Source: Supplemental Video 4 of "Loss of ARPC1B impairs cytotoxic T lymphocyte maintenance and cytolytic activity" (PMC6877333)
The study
The authors ask what the Arp2/3 complex, which nucleates branched actin filaments, does in killer T cells. They use mouse T cells treated with a drug and human T cells from patients lacking one Arp2/3 subunit, ARPC1B.

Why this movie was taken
It belongs to the drug experiments on migration. Mouse OT-I cytotoxic T lymphocytes express EGFP-Lifeact (green, labels F-actin) and migrate on ICAM-1. They are treated with 90 µM CK666, which holds Arp2/3 in an inactive state; cells were pretreated for 10 min and the drug was kept on during imaging. A companion movie shows cells given the inactive control compound CK689. There is a single green panel, from spinning-disk Z-stacks with 1 µm steps (60x objective), one time point every 3 s for 5 min. Scale bar 5 µm. No treatment label or clock is printed in the frames shown, so the treatment is taken from the caption number.

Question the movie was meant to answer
How do T cells move, and what do their shape and edges look like, when Arp2/3 is inhibited?

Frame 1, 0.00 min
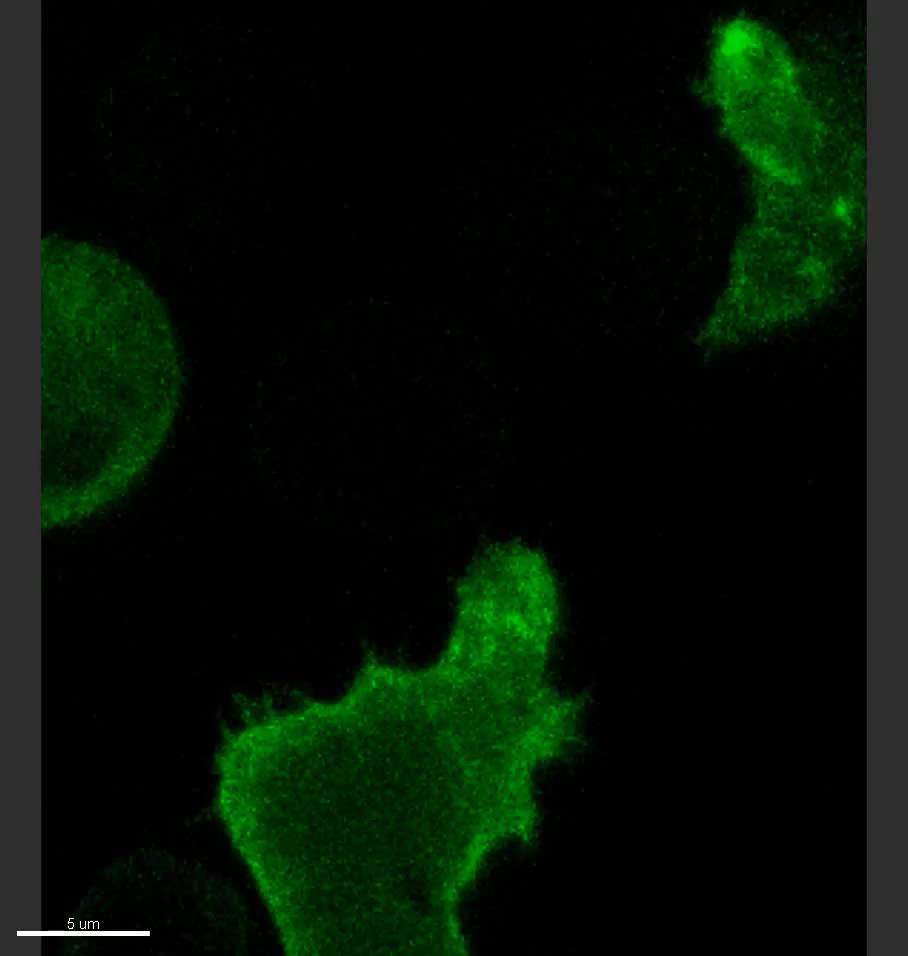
These cytotoxic T lymphocytes crawl by coupling actin growth to adhesion: LFA-1 integrin grips the ICAM-1 substrate, polymerising actin pushes the front membrane outward, and myosin II contracts the cortex and draws up the rear. In T cells on ICAM-1, the front is normally a broad, thin lamellipodium, whose dense branched network Arp2/3 builds by nucleating new filaments from the sides of existing ones. CK666 should block that branching while leaving formins free to elongate unbranched filaments, so the experiment asks what kind of edge and movement remain.

The drug has already acted for at least 10 minutes, so this is not an untreated baseline. The large lower cell still has a Lifeact-rich cortex and has pushed out a blunt, finger-like lobe about 3.5 µm wide instead of a wide fan, and fine filopodia-like spikes fringe its shoulders and flank. These spikes probably contain formin- or Ena/VASP-built bundles, though Lifeact cannot identify the nucleator. A second cell is elongated, with F-actin concentrated at one narrow end, while a third is round and smooth, apparently unpolarised. Polarity and protrusion therefore seem possible with Arp2/3 inhibited, but one frame cannot tell whether the lobe is advancing or retracting.

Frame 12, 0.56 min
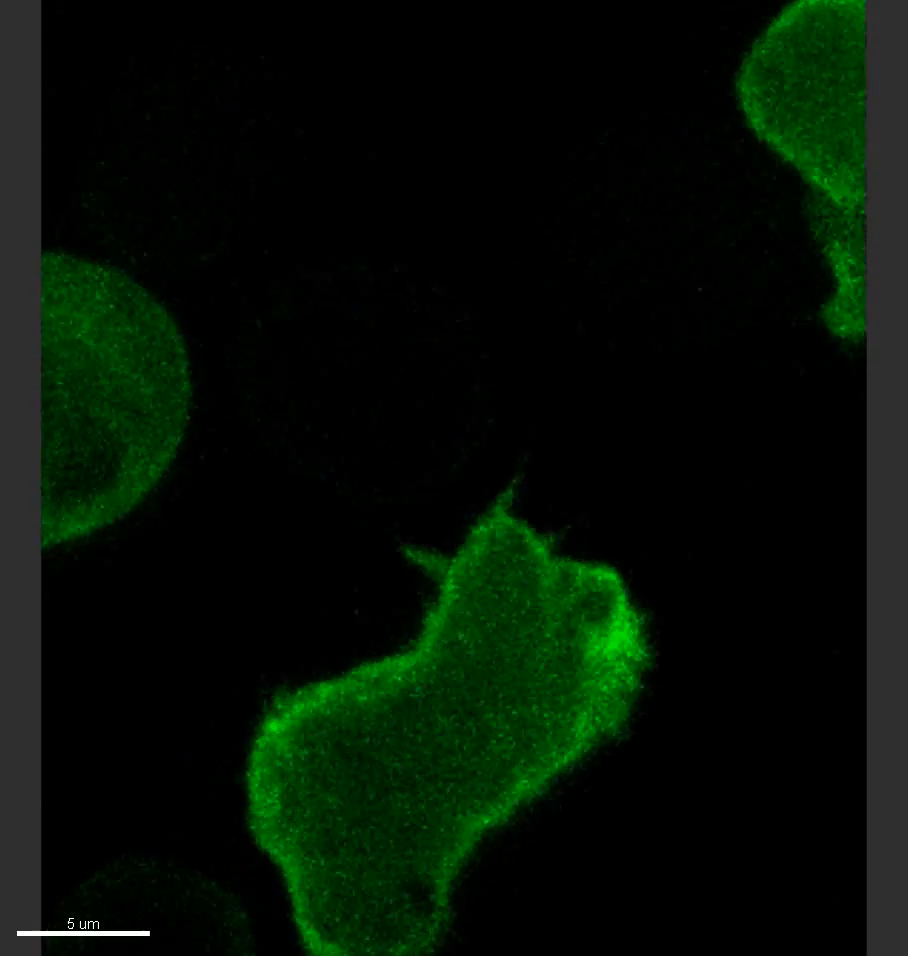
The lobed cell is moving forward without spreading a lamellipodium, and its first new front beside the lobe looks bleb-like. The lobe's tip gained about 1 µm in half a minute and the cell body followed. The lobe's internal Lifeact signal gave way to a rim around a dim interior, probably because thicker cytoplasm flowed in. Spikes at the tip and side lengthened to 1.5-2 µm, so filament elongation continues, which fits unbranched bundles.

On the opposite flank an F-actin patch was already present by about 0.3 min. In the cleft between it and the lobe, a dim, smooth, rounded bulge rose within about 6 s, from 0.35 to 0.40 min. It had a Lifeact-rich rim by about 0.5 min, while the lobe's old rim, now inside, faded; the patch brightened as well. Membrane advancing before its own cortex suggests pressure-driven expansion, probably by myosin, and moves the leading activity sideways.

The elongated cell changed faster. A dim, smooth bulge swelled past its F-actin-rich end, leaving that older actin inside, then merged into a rounded body trailing a narrow tail, again suggesting blebbing. Movement through the focal plane could exaggerate it. The round cell remains unpolarised, so responses differ between cells.

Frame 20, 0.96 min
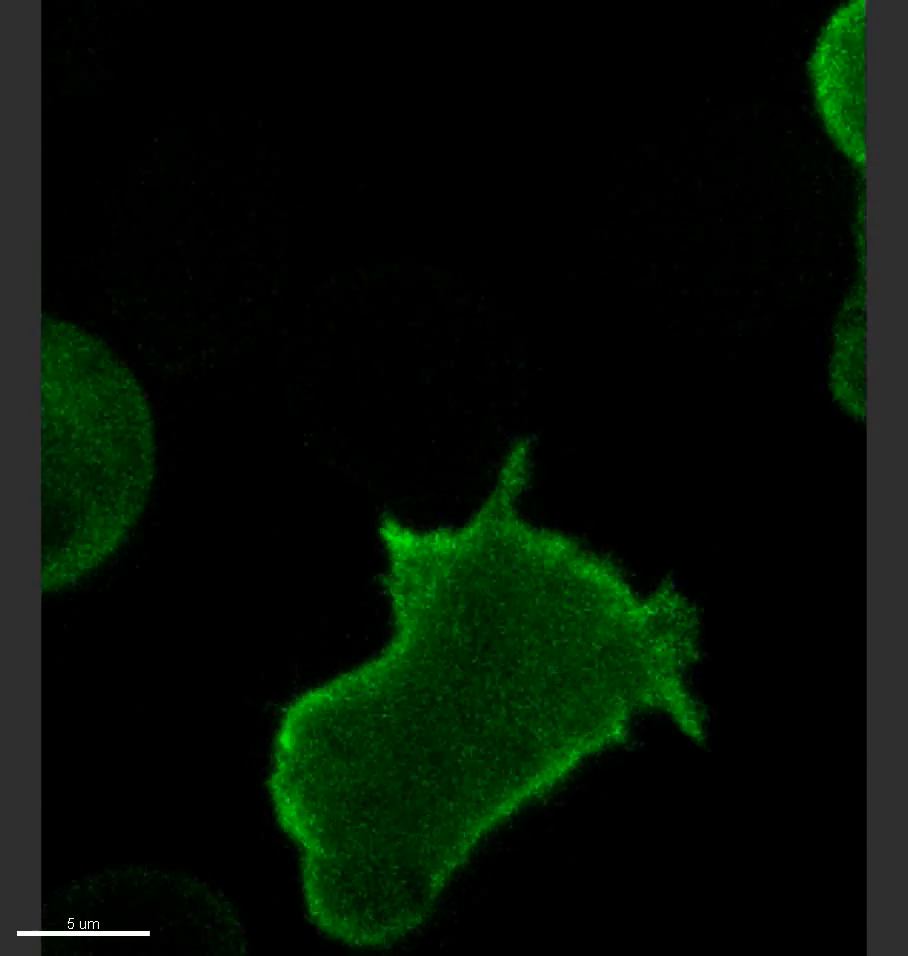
The lobed cell is turning its finger into a broad, spiky front by advancing between and behind its actin bundles. The notch between lobe and flank bulge filled within about 10 s, giving one front roughly 10 µm wide. The flank's F-actin patch then broke into spikes and became a ragged sheet reaching about 2 µm further, while the side spike ended up as the corner of a widening, Lifeact-filled web. The tip spike thickened and reached about 2.5 µm. Bundles probably form first, with membrane and cytoplasm filling between them; the small sheets could also reflect residual Arp2/3 activity. The rear followed by nearly 1 µm and pinched into a rounded knob, consistent with myosin contraction, so translocation continues.

The elongated cell drew its tail into a thin strand while a rounded, dim knob enlarged at the far end, possibly another bleb. The round cell shifted 2 µm without changing shape, suggesting weak adhesion and passive drift.

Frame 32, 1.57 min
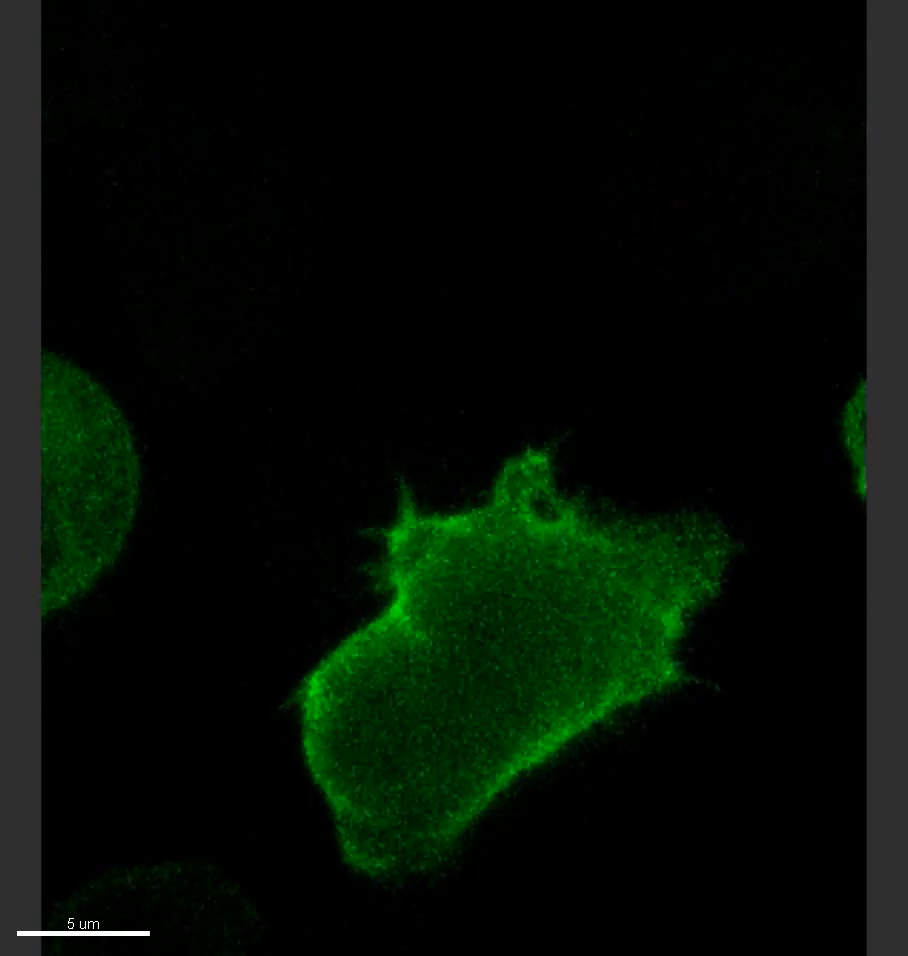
The lobed cell is now pulling up its rear steadily while its front turns further toward the flank. Along the line of travel the rear advanced about 1.3 µm in the first 18 s and about 1.4 µm in the next 18 s. The rear end first swung toward the flank side, then its knob shrank into the body. A constant pace fits continuous myosin contraction with LFA-1 adhesions letting go in step, though neither is labelled. The tip of the original lobe gained almost no ground, so the cell shortened.

From about 1.26 min, a thin, dim, Lifeact-filled sheet grew 2-3 µm between tip spike and flank, beyond the older actin rim. Its ragged edge argues against a simple bleb, so sheet-like protrusion is possible here, through residual Arp2/3 or formin-built filaments. The flank spike meanwhile withdrew to a fine fibre.

The tip spike swelled into a club, then a stubby lobe joined to the front by an arch around a 1 µm gap, perhaps a folded bundle or a forming macropinosome. The elongated cell largely left the field, so its fate cannot be judged.

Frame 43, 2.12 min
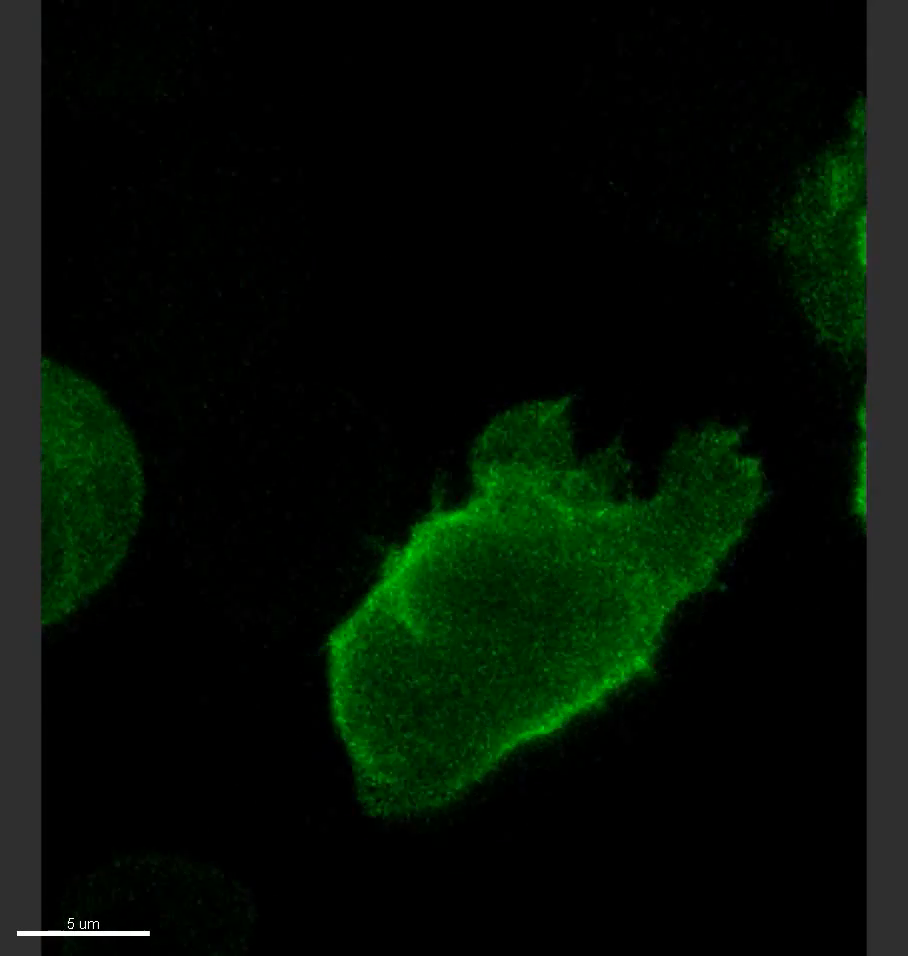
The lobed cell keeps translocating, but its front has split into separate projections instead of one continuous lamellipodium. The flank sheet extended about 3 µm into a jagged, Lifeact-filled lobe, while smaller spiky sheets formed between it and the old tip. The gap beneath the tip's arch closed within about 12 s without leaving a visible vesicle, so a folded bundle now seems likelier than a macropinosome.

In the last 6 s, a dim lobe about 3.5 µm wide burst out beside the old tip spike, leaving brighter F-actin at its base. Its smooth, rounded side and speed suggest pressure-driven membrane expansion, while its pointed corner near the spike fits membrane filling in along a bundle; both may contribute.

The rear rose steadily by about 2 µm, keeping pace with the front, probably through myosin contraction. The opposite shoulder's notch smoothed over, leaving an internal F-actin streak, perhaps a cortical fold. The round cell remains unpolarised, while a ragged, Lifeact-rich protrusion of uncertain identity entered at the field edge.

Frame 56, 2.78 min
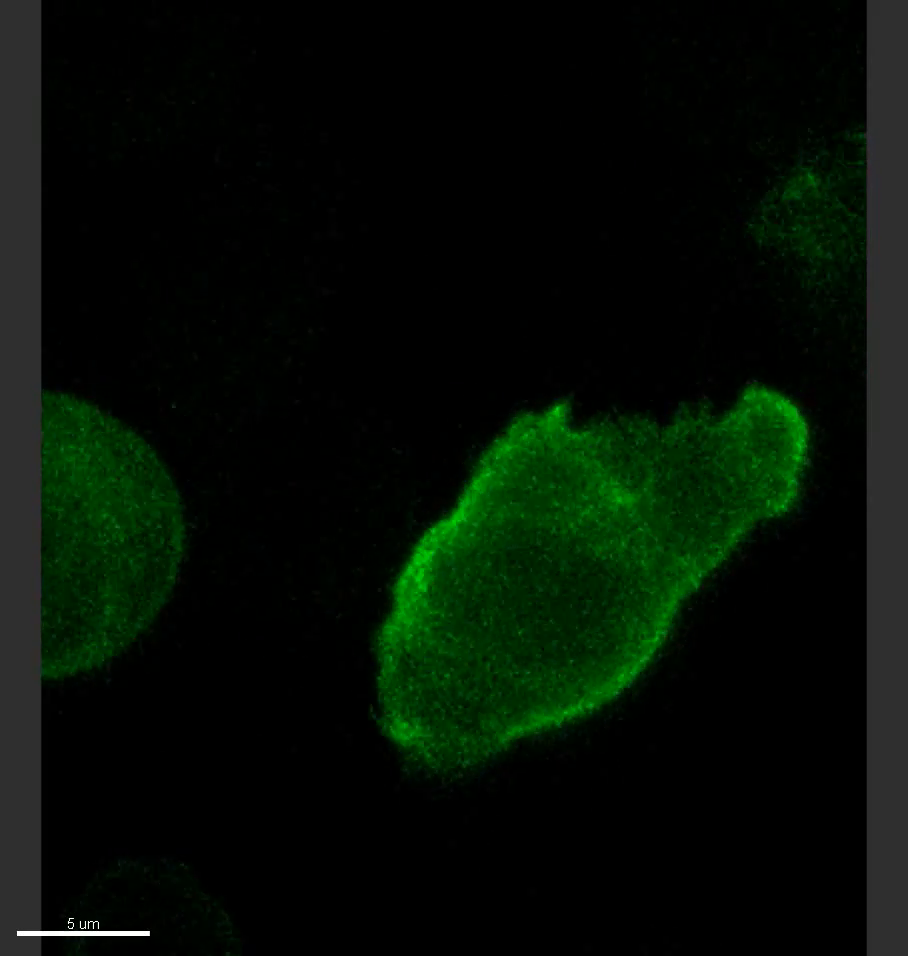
The lobed cell now seems to advance partly by blebbing, with spiky sheets filling the space between. The dim lobe beside the tip spike gained a Lifeact-rich rim within about 6-12 s while the older F-actin arc at its base faded, strengthening the pressure-driven reading. The flank lobe then followed the same sequence: at 2.58 min a dim, smooth bulge emerged beyond its actin edge, by 2.68 min it had a rim with the old actin still inside, and by 2.78 min that inner band was gone and the outer rim bright. Membrane probably detached under myosin-generated pressure before new cortex formed, perhaps through formins. Neither bulge retracted, so the gain was kept.

Between them, a thin, ragged sheet filled the notch, leaving the former rim as an internal streak; residual Arp2/3 activity remains possible. The rear moved up 2-3 µm, briefly trailing a fine fibre, probably still held by adhesion. The round cell drifted without polarising, and the edge neighbour faded, perhaps leaving the focal planes.

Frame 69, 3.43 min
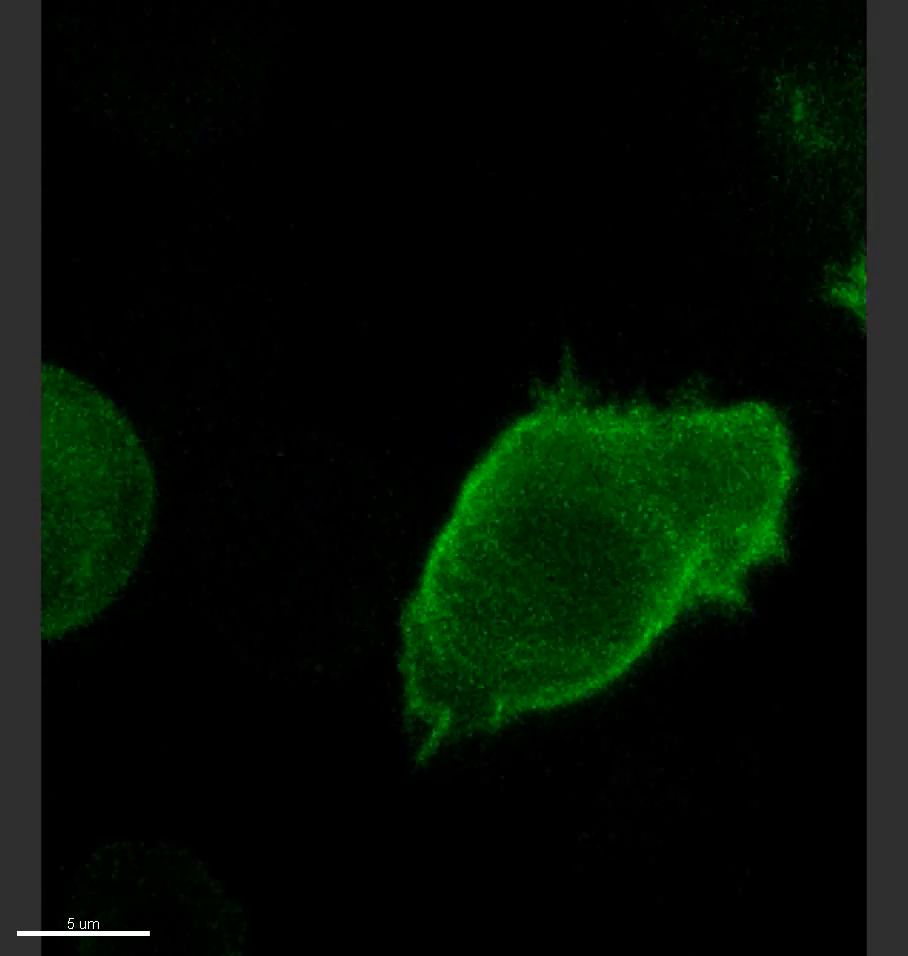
The lobed cell is mostly consolidating its front while starting a new actin-rich protrusion on its side. The flank lobe stopped advancing and slipped back about 0.5 µm. The notch beside it became a continuous Lifeact-rich rim, with thin ragged sheets and a roughly 2 µm spike ahead of it, so cortex now spans the formerly split front.

Behind the flank lobe, a tiny spike appeared at 2.88 min, thickened into a web by about 3.13 min, then became a two-pointed sheet reaching 1.5-2 µm. It held F-actin from the start, unlike the dim bulges, so polymerisation probably drove it. This supports bundle-first growth with membrane filling in, though residual Arp2/3 could contribute.

The rear moved up about 1 µm by 3.18 min, shortening the cell, then stalled. From 3.23 min a short F-actin fibre stood out there as the dim membrane around it withdrew. Its tip kept its place while the body behind the front stopped gaining ground, so the rear is probably held by adhesion that has not let go; contraction may continue without moving it. The round cell drifted without polarising, and a neighbour extended forked, Lifeact-rich spikes into the field.

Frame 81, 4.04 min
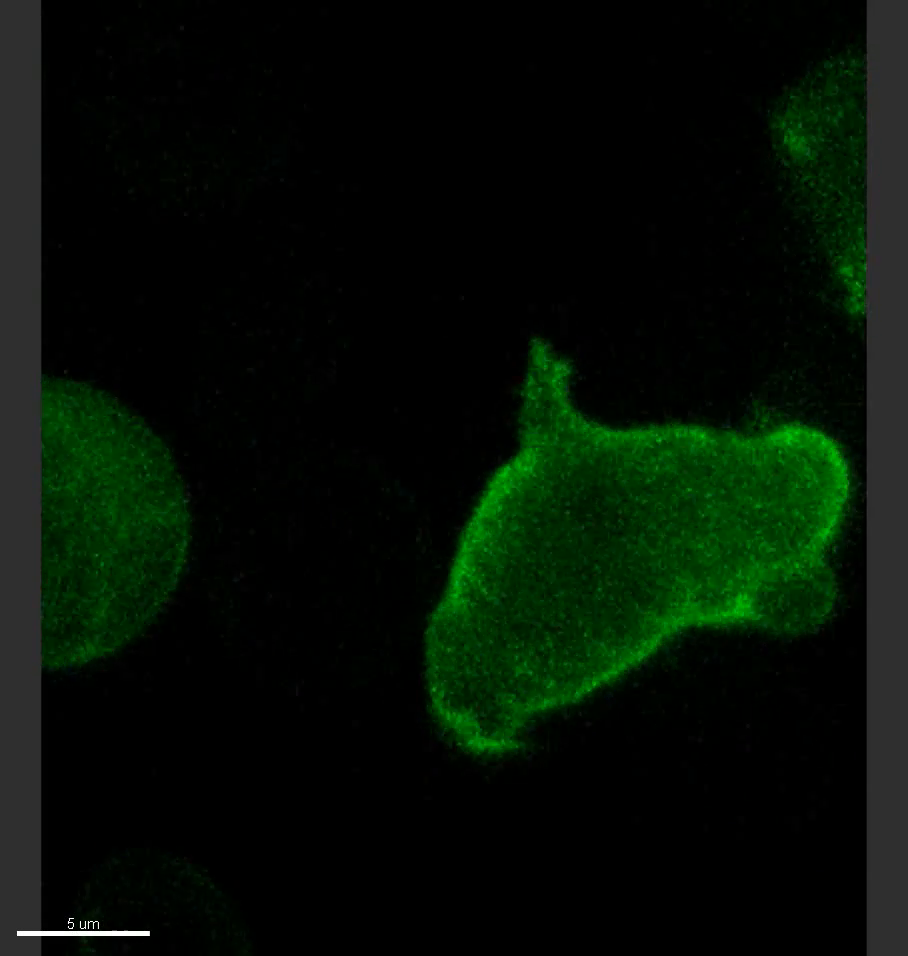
The lobed cell has resumed advancing toward its flank by repeated, bleb-like expansion. After the pause, a dim, smooth bulge rose beyond the flank's F-actin edge at 3.64 min. By 3.74 min it had its own rim with the old actin inside, and by 3.84 min that inner band had faded. The lobe kept a gain of about 2 µm. The side protrusion rounded off and merged into the edge, and in the last 6 s another dim, rounded bulge, about 3 µm wide, emerged beside it, leaving bright F-actin at its base. The pattern fits myosin-driven pressure pushing membrane out before cortex rebuilds.

At the opposite shoulder, the spike filled into a finger nearly 4 µm long. Its tip hardly advanced, so it formed mostly by widening while the ragged front beside it smoothed and slipped back nearly 1 µm.

The rear stayed stalled while its fibre was pinned, even as the flank expanded. The fibre held until about 3.89 min, swung more than 2 µm sideways within 3 s and folded into a Lifeact-rich band by 4.04 min. As it let go, the rear moved up by 0.5 µm or more, so an adhesion there probably had been holding the rear back. The round cell drifted, still unpolarised.

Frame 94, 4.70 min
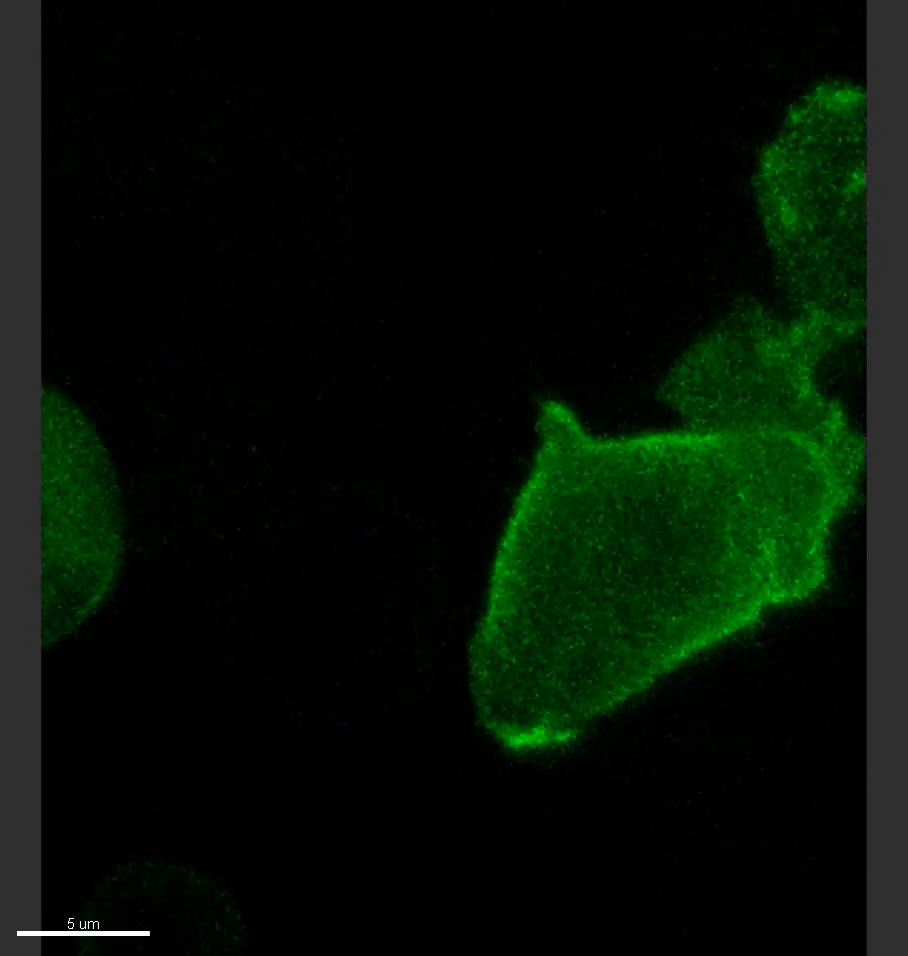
The lobed cell now combines bleb-like expansion with its broadest sheet yet. The dim bulge beside the side protrusion gained a Lifeact-rich rim by 4.14 min with the old actin still inside. That inner arc faded by about 4.34 min, and the bulge merged into the front, again consistent with cortex rebuilding after detachment.

At the same time, a faint patch at the flank lobe's edge grew into a thin, ragged fan about 5 µm long, while the older body rim persisted at its base. Growth outward from this cell makes it the likely owner, although by 4.60 min the fan met the neighbour and their boundary became unclear. If so, inhibition has not abolished wide sheets; residual Arp2/3 or formin-built filaments could support one.

The opposite finger shrank from about 4 to 1.5 µm, so that shoulder lost the competition for protrusion. The rear side moved about 1.5 µm toward the flank, leaving a compact F-actin band, probably through contraction. The round cell drifted outward, unpolarised.

